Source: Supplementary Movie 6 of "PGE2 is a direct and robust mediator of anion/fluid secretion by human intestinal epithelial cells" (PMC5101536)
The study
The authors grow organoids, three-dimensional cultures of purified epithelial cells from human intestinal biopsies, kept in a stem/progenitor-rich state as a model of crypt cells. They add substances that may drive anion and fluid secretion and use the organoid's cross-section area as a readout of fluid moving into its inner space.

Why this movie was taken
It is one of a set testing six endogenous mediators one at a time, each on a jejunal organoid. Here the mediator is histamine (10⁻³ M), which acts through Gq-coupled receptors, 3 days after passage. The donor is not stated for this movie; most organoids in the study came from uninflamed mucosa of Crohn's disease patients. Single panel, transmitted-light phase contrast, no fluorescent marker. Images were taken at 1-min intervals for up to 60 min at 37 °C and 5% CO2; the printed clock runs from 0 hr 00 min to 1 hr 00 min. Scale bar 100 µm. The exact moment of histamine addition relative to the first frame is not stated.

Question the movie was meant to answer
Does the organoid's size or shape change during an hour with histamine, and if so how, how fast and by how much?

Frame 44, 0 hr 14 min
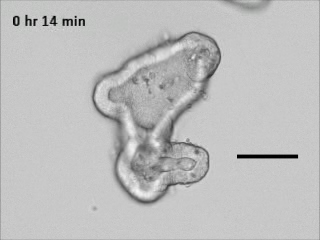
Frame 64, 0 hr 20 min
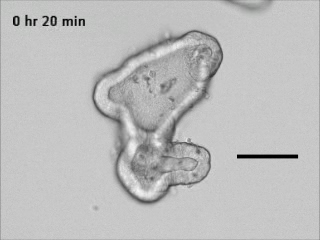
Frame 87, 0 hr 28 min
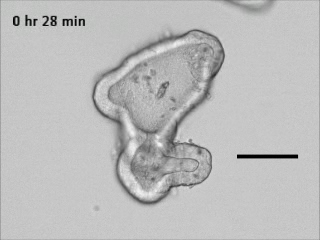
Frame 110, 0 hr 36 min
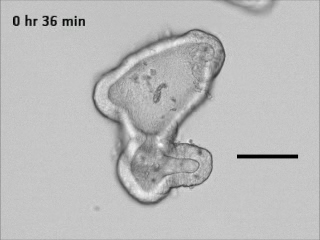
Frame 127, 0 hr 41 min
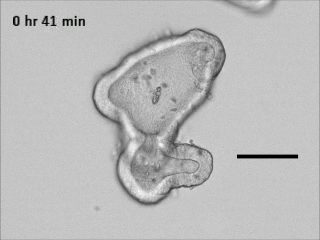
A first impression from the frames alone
Flecks and central clump change focus in opposite directions, suggesting they move apart in depth. Seen: at about 14-17 min the flecks toward the left bud are fairly dark and defined while the central clump is soft. By 31-46 min the clump is crisp and the flecks have become soft grey patches. A simple stage focus shift could not by itself show relative motion, but a tilt, rotation or depth change of one object could. Inference: the flecks may ride on a roof or floor of the lining that moves away from the focal plane as the chamber deepens, while the clump settles or is carried into focus. If so, the organoid also swells along the optical axis, and cross-section area underreports fluid even more than wall thinning alone implies.

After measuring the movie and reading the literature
Loose clump inside organoid comes into focus
As one gut organoid filled with fluid, a loose clump inside it slid and came into focus while one nearby pair of specks blurred slightly; ordinary microscope focus drift can explain the blurring, so the movie does not show that the organoid grew deeper.

The test that would decide this, a z-stack, does not exist, and the best control available went against the reader's inference.

The upper chamber of this organoid holds small specks and one larger clump, probably shed cells. The clump does come into focus: its sharpness rises from 6.4 at frame 44 to 11.3 at frame 142, and in 72 of 72 choices of box and filter (median x1.72). It also rotates and slides. By hand the shift is about 39 µm relative to the flecks, starting from a soft position; an automatic centroid gives about 16 µm between frames 64 and 184. Outside debris moves about 4 µm. So one loose body moves inside one lumen.

The opposite half of the observation is weaker. Of six tracked specks only the main pair blurs robustly (x0.85, 72 of 72). The stalk, left fleck, hexagon and G1 depend on where the box is placed, and G2 sharpens in 67 of 72. "Flecks lose focus" should be read as one pair.

The reader proposed checking outside debris. It is not constant: it passes through best focus near 10 min and then falls x0.86, in 72 of 72, just as the pair does. From frames 53-64 to 87-100 the two fall by x0.86 and x0.89. Strong early refocusing also occurs in other movies, including barely swelling bradykinin. Focus drift through two depths therefore accounts for the pair and could account for much of the clump's sharpening. Some results resist it: debris on the bud rim does not blur, the outside debris partly recovers while the pair does not, and drift cannot slide or rotate the clump. Rotation without depth change remains possible.

That the chamber deepens, and that area underreports fluid, is untested. Sharpness gives neither sign nor scale of depth, and attachment of flecks to roof or floor is assumed. Area grows 10% in these frames, but both area and debris blur track the clump and the flecks, so correlation cannot choose.

Other movies do not establish a repeat. PGE2 looks suggestive by eye; the bradykinin debris measure depends on the box.

The paper's text and the figures viewed (Figs 1-3, S1, S3-S6) report area, not debris or depth. The nearest opened study, PMC12920202, describes swelling organoids with luminal debris, scored in 2D. What remains is one moving clump and a caution: focus in these movies is confounded by drift.

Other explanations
1. Global focus drift through objects at two fixed depths: contributes about 85%; sufficient for the focus changes, setting aside the clump's in-plane motion, about 45%.
For: large refocusing in the first minutes here and in barely swelling bradykinin (background specks 2.97 to 1.6 by 8 min) and in ACh (debris 2.7 to 8.4 by 14 min). Outside debris falls in step with the main pair.
Against: bud-rim debris sharpens slightly; debris partly recovers while the pair does not; clump moves in plane.

2. Clump rotates or unfolds without changing depth: about 25%.
For: visible rotation and shape change.
Against: diffuse, defocused look at frames 32-44.

3. Flecks change shape or disperse: about 25% for part of the fading.
For: matched-blur correlations of 0.58-0.83.
Against: soft patches stay in place.

4. Tilt of the organoid: about 15%.
For: upper-left pair softens while lower-right G2 sharpens (67/72).
Against: the other flecks show no ordered gradient.

5. Measuring-box or compression artefact: <3% for the clump and main pair (72/72 each); likely for the left fleck, stalk, hexagon and G1 changes.

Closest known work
PMC5101536 (opened): same movie; reports area only.
PMC12920202 (opened, passages): nearest in biology. Murine intestinal organoids swell, the epithelium flattens and luminal debris increases; scored as 2D lumen area over total area. Same: swelling with debris in the lumen. Differs: cytokines over hours, and no debris motion or focus in the passages read.
PMC10937908, OrgaSegment (opened, passages): bright-field 2D organoid size as a secretion readout; the passages read do not cover debris focus or depth.
PMC9388485 (opened, passages): light-sheet imaging with 3D lumen segmentation, the method that would settle depth.
PMC10987482 (abstract only): reference focal plane from beads, relevant to drift.
Left as new: only the sight of one clump moving and coming into focus in one organoid. 3D swelling and shed cells in the lumen are established knowledge. 8 searches found no exact match.

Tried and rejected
My first reading, that outside debris is flat after frame 53 so drift cannot explain the later changes, was rejected: in wider time averages debris falls x0.86 from frames 53-64 to 87-100, as much as the main pair's x0.89. My first claim that the hexagon sharpens and the stalk fades was also rejected as box-dependent (33/72 and 50/72). The bradykinin luminal debris seemed to sharpen without swelling (5.9 to 8.5), but a shifted box gave 6.8 to 7.7. Correlation with area or debris cannot discriminate. The neighbour at the top edge moves into the frame and is unusable. PGE2 automatic area broke up after about 40 min and late values are discarded.

